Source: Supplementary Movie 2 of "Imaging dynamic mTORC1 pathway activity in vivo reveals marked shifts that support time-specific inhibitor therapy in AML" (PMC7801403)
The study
The authors transplant fluorescent-probe-carrying mouse AML cells (driven by the MLL-AF9 oncogene) into sublethally irradiated mice and image the skull (calvarial) bone marrow of live animals, following mTORC1 signalling, proliferation and cell death during disease and chemotherapy (doxorubicin plus cytosine arabinoside, Ara-C).

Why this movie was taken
It follows individual AML cells in the marrow on day 2 of chemotherapy. The cells (FM4-SCAT3.2) stably express a caspase-3 FRET probe, Amcyan linked to mVenus through a caspase-3-cleavable sequence. Intact probe gives FRET (mVenus) emission; cleaved probe gives Amcyan emission. Colour code: green, FRET-positive (live) cells; yellow, FRET-negative (apoptotic) cells. Red is not explained for this movie; it may be the Amcyan channel. Single panel, intravital confocal time lapse, the higher-magnification view of a pair (Movie 3 is the lower). Frame interval, duration and scale are not given in the text available, and no clock or scale bar is visible in the frames.

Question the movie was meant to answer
Does the caspase-3 reporter signal of individual AML cells in living marrow change during chemotherapy, and if so, when and in which cells?

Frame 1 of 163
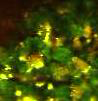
Leukemic cells in the skull marrow are already in mixed states on day 2 of chemotherapy, some with intact caspase-3 reporter and others with the FRET-negative signal. These MLL-AF9 cells grow packed among sinusoids, stroma and macrophages. Doxorubicin blocks topoisomerase II and Ara-C stalls DNA synthesis. In other work, the resulting damage, often through p53 and BCL-2 family proteins, permeabilises mitochondria and activates caspase-9, then caspase-3. Caspase-3 cuts the linker joining Amcyan to mVenus, so energy transfer is lost and Amcyan emission rises. Because cleavage is irreversible, the probe records a cell's commitment to death, and the movie asks which cells cross that line, and when.

Several large, smooth, rounded cells near the centre keep FRET, so their executioner caspase is probably still largely inactive. Among them lie FRET-negative cells and small, bright, compact or irregular bodies, which would fit shrunken cells and apoptotic fragments. Some of the brightest could instead be autofluorescent macrophages or engulfed debris, and overlapping cells could mix the two signals. The dark band below the central cells, poor in reporter, may be a vessel, but no vessel label confirms it. One frame cannot show whether any cell is switching now; a FRET-positive cell converting in place would.

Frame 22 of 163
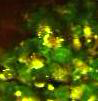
The large central leukemic cell has not crossed into death over these 21 minutes: it keeps its rounded outline and its FRET signal, so its caspase-3 probably remains too low to cleave much of the probe. No FRET-positive cell clearly converts in place, despite two days of drug. In other work, individual cells often delay for variable times before mitochondrial permeabilisation, then cleave the probe quickly, so quiet stretches are expected.

The one abrupt event is shared by the tissue. Within about two minutes late in the interval, FRET emission rises by roughly a tenth across the field and then stays up, which fits a small focal or intensity shift rather than many cells changing caspase activity together. The thin tail of the bright cell on the opposite flank dims in that same step, so retraction is not shown. The elongated FRET-negative cell on the central cell's lower flank has been changing more gradually and becomes patchy while gaining FRET-positive signal. Cleavage would do the opposite, so a live neighbour probably shows through beside it. Bright material also gathers around the body just above the central cell, possibly blebs or a phagocyte's contents.

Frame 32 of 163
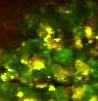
The most active site is the FRET-negative body touching the central leukemic cell, where material is being rearranged while its live neighbour stays intact. Its bright, nearly continuous rim breaks into separate clumps. A compact granule appears early on the flank away from the thicker rim and persists as a wedge, and a dark, rounded gap opens beside it. Late apoptosis could do this: in other work, caspase-cleaved ROCK1 drives actomyosin contraction that blebs and splits the dying cell (PMC8087448). A macrophage moving engulfed fragments around dark vacuoles would look similar, and without a macrophage marker I can't choose.

The central cell keeps its FRET signal and rounded shape. Both of its signals dim slightly and in proportion late on, so focus or movement explains this better than caspase-3 cleavage, which would raise one as the other falls. Contact with a FRET-negative neighbour has not visibly triggered its own death.

The patchy cell directly below it remains one body of similar size.

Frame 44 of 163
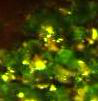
The sharpest change is in the FRET-negative cells beside the central leukemic cell, on the side away from the patchy body. One bright, compact cell holds its place for most of the interval, then within about four minutes tilts, narrows to a crescent and shifts away from the central cell, well beyond the slight general drift. A cell in late apoptosis rarely crawls, so this is probably a corpse being carried or squeezed by a moving phagocyte, or an autofluorescent macrophage itself; a tilt through the focal plane is also possible. Its dimmer neighbour instead fades and rounds down gradually, which fits shrinkage or loss of probe from a dying cell, or sinking out of focus.

The body touching the central cell looks more divided: its clumps appear as discrete granules and the remaining mass becomes smaller and dimmer. The image also sharpens over the same minutes, so finer granules need not mean further fragmentation; the loss of mass is the firmer change, and digestion, fragmentation or a focal shift could each explain it.

The central cell stays rounded and FRET-positive, so caspase-3 probably remains largely inactive there.

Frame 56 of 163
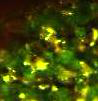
The brightest FRET-negative body, on the marrow side away from the crescent-shaped cell, is reshaping actively. A small nub on its flank facing the central leukemic cell lengthens into a tapered spike within about eight minutes and persists, while its branches on the other side remain. Growing one process while keeping others suggests a living, branched cell, probably a macrophage carrying probe-containing debris or autofluorescent material. An apoptotic leukemic cell could also extend a thin protrusion, so FRET-negative signal alone does not identify it as a dying cell.

Above the central cell, the less bright material narrows from a broad wedge to a strand whose tip rests on the edge of the central cell, while the separate clumps regroup into a curved mass around a dark gap. A phagocyte moving its contents could do this, though a focal shift could contribute.

The central cell holds nearly the same FRET emission, and only the edge under the strand gains a little FRET-negative signal, which fits overlap there; caspase-3 cleavage is not evident. On its lower flank a small FRET-positive cell now shows where the elongated FRET-negative cell had reached.

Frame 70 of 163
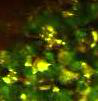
FRET-negative signal spreads over the central leukemic cell, the first event here that could be caspase-3 cutting its probe, but its course fits a neighbour sliding over a live cell better. The cell stays FRET-positive through the first half of the interval; then, within about seven minutes, mixed signal appears at its edge nearest the granular body and extends across much of its centre, while its far margin still looks FRET-positive. It begins where the dim FRET-negative strand touched this cell, and the strand's own position empties as the patch widens.

Two features argue against simple cleavage. A soluble probe should convert almost evenly, because diffusion makes effector-caspase activity homogeneous across the cytosol (PMC2831829). In the authors' movie of cultured AML cells on Ara-C, dying cells do convert as a whole, losing about a third or more of their FRET emission as the cleaved signal rises. Here the FRET-negative signal at the centre rises by about a third while FRET emission falls only by about a tenth: signal is mainly added. A focal change could contribute, and early apoptosis beneath a covering process is not excluded.

The small FRET-positive cells on either side do not convert, so this is no global change. The spiked cell keeps its process.

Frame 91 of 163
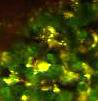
The central leukemic cell does not recover its former rounded FRET signal. The FRET-negative patch over it keeps widening for about the first ten minutes, then contracts a little but still covers more of the cell than at the start, and FRET-positive signal weakens further, remaining mainly on the far side. The small FRET-positive cells beside it persist, so a general loss of signal is unlikely. Falling FRET now makes cell death more plausible, but the FRET-negative signal does not rise in exchange; it dims slightly too. No blebs or fragments form either, whereas cultured AML cells in the authors' Ara-C movie bleb soon after converting. A live cell covered by a neighbour, or sinking out of focus, fits at least as well as apoptotic collapse.

The patchy cell below becomes more angular and sends a thin FRET-negative strand up to join the patch. This could be a phagocyte reaching toward the cell or a tether between dying cells, and it keeps overlap by a neighbour likely.

In the granular body, the part nearest the central cell merges into a smoother wedge, while small granules persist at its tip; this could be moving cargo or image sharpness. The spiked cell keeps its process.

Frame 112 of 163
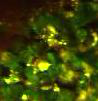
The central leukemic cell's site stays in the same mixed state for these 21 minutes: the FRET-negative patch holds roughly the same area, and both signals brighten slightly in step, so the balance between them does not move. Cleaved probe cannot be rejoined, so a steady state is compatible with past caspase-3 activation, but the absence of blebs or fragments after some 40 minutes would be unusual for a cell that had completed cleavage. A FRET-negative neighbour lying over a live cell would look equally steady. The adjacent small FRET-positive cells keep their signal, so any killing remains cell by cell.

The spiked cell begins a real change: the branches on the side away from its spike thin and dim, losing about a quarter of their bright area, while the spike keeps its length. That could be a phagocyte withdrawing processes or emptying them of signal, or branches leaving the focal plane.

The patchy cell below changes gradually from angular to rounder and duller, and its link to the patch weakens to a short, faint arm. No cargo visibly passes along the link, so engulfment is not shown. In the granular body, the smooth wedge becomes lumpy again while its tip granules persist.

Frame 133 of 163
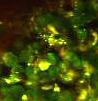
The central leukemic cell's site moves back toward the FRET-positive state, which irreversibly cleaved probe cannot do. From a few minutes into the interval the FRET-negative patch loses over a third of its area, drawing back to a strip on the edge facing the granular body, while FRET-positive signal returns over part of the remaining area. The likeliest reading is that a FRET-negative neighbour or phagocyte process covered a live cell and is now moving off; a different live cell coming into view could look the same.

The spiked cell keeps its spike but loses most of its bright branches on the opposite side: they thin until one remains only as a granule separated from the body. This suits a phagocyte withdrawing processes or leaving cargo behind, though movement out of focus or a shedding, dying cell remain possible.

FRET-positive cells beside the spiked cell become brighter, rounder and clearer, and small FRET-positive bodies start to appear between cells. They could be fragments or vesicles carrying uncut probe, or structures entering the focal plane. One lies where the patchy cell's arm had been. The patchy cell's cytoplasm resolves into clumps with a bright lower edge, consistent with fragmentation or phagocyte cargo.

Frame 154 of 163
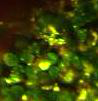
Small FRET-positive bodies continue to accumulate between the leukemic cells, to about three to four times their number over the first 110 minutes, while FRET-negative granules do not increase. They carry mostly uncut probe, so they are not typical caspase-3-positive fragments; they may be vesicles or blebs shed by live cells, debris of cells dying without much caspase-3 activity, or bodies entering the focal plane.

No leukemic cell clearly converts. The small FRET-positive cell beside the spike brightens by about a quarter with its signal balance unchanged, and its partner on the other side becomes more clearly rounded, so caspase-3 probably remains low in both, despite the drugs and FRET-negative neighbours.

At the central cell's position the FRET-negative strip shrinks further and the balance continues to move toward FRET. It does not regain a convincing outline of the original cell, so I can't tell whether that cell survived beneath a covering neighbour or was replaced in view by another.

The spiked cell keeps its spike, but the branches on its opposite side dim to almost nothing. Fine detail softens across the field by the end, so the fading link to the bright granule, the smoother patchy cell and the granular body's short strands need not be biological changes.

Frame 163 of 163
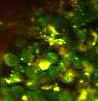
No leukemic cell crosses into the FRET-negative state in this last stretch of about six minutes. The small FRET-positive cell beside the spike keeps its signal and outline; its partner on the spiked cell's other side also stays FRET-positive, though its edge becomes less distinct. Both have probably kept caspase-3 activity too low to cut much probe. The central cell's site still holds only the FRET-negative strip and weak mixed signal, so its fate remains unresolved: no cell in this movie gives an unambiguous, lasting conversion in place.

The granular body's granules blur into strands and separate again between images taken about five seconds apart at the very end, far too fast and too field-wide to be cargo transport. Its granule-to-strand cycling is therefore image sharpness, and fragmentation or digestion cannot be read from it.

The spiked cell still carries its spike and a thin link to the bright granule, while the other branches opposite the spike have not returned. A cell that holds one process and loses others would suit a macrophage, unproven without a marker. The small FRET-positive bodies between cells remain numerous, so they are not a momentary flicker.

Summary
MLL-AF9 leukemic cells in the skull marrow carry a caspase-3 probe that loses FRET irreversibly when cut. Doxorubicin and Ara-C damage DNA; in other work, this leads through mitochondrial permeabilisation to caspase-3 activation. The clock on the companion lower-magnification movie of the same field gives one frame per minute, 2 h 39 min in all, the last four frames being only seconds apart. On day 2, cells are already mixed at frame 1: rounded FRET-positive cells lie among compact, granular or branched FRET-negative bodies.

The large central cell stays rounded and FRET-positive for about the first hour. From about frame 63, FRET-negative signal spreads over it from the edge touched by a FRET-negative strand, widens until about frame 79 and holds to about frame 112. It then draws back to a strip as FRET-positive signal partly returns, which cleaved probe cannot do. Overlap by a neighbour is the likeliest explanation, but the cell's fate remains unresolved at frame 163.

Nearby, a compact FRET-negative cell becomes a crescent within about four minutes before frame 45. A branched one grows a spike between frames 43 and 52 and keeps it, but loses most of its other bright branches from about frame 95. From about frame 115, small FRET-positive bodies accumulate between cells. The granular body's cycling reflects changing sharpness.

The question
The movie answers this partly. It shows that leukemic cells differ in reporter state during chemotherapy: FRET-positive and FRET-negative signals coexist throughout, sometimes in contact, and small FRET-positive cells touching the branched cell keep their signal to the end. So contact alone does not trigger death over this period.

The only candidate for a switch in view is the central cell, between about 62 and 78 minutes. In the authors' movie of cultured AML cells on Ara-C, converting cells change as a whole, lose about a third or more of their FRET emission and soon bleb. The central cell changes from one edge, gains FRET-negative signal before losing much FRET, never visibly blebs and partly reverts. I therefore cannot call it a conversion. In this small field no cell switches clearly in over two and a half hours; most FRET-negative bodies were already so at the start. Without a cell outline marker, depth or separate channels, the fraction of cells dying cannot be given.

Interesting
First, the branched FRET-negative cell grows a spike in under ten minutes, keeps it for nearly two hours and loses most of its other bright branches over about an hour. It may be a macrophage with autofluorescence or engulfed probe, so FRET-negative counts could include host cells; marrow macrophages are known to take up dying AML cells (PMC8884913). Confidence is moderate. Labelling CD169 or F4/80, and imaging mice given probe-free leukemia, would test this.

Second, the cell that becomes a crescent by frame 44 thins into an arc around a dimmer body by frames 133–163. It could be a phagocyte cupping a target, or a corpse pressed against one. Confidence is low. A macrophage marker with a pH-sensitive leukemic-cell label, imaged in three dimensions, would separate these.

Third, small FRET-positive bodies become three to four times as numerous late on, while FRET-negative granules do not. They might be vesicles or blebs shed with uncut probe, debris of cells dying without much caspase-3 activity, or structures drifting into focus. The increase in this field is fairly clear, its cause unknown. Imaging in depth with an annexin V label, with and without a caspase inhibitor, would test this.

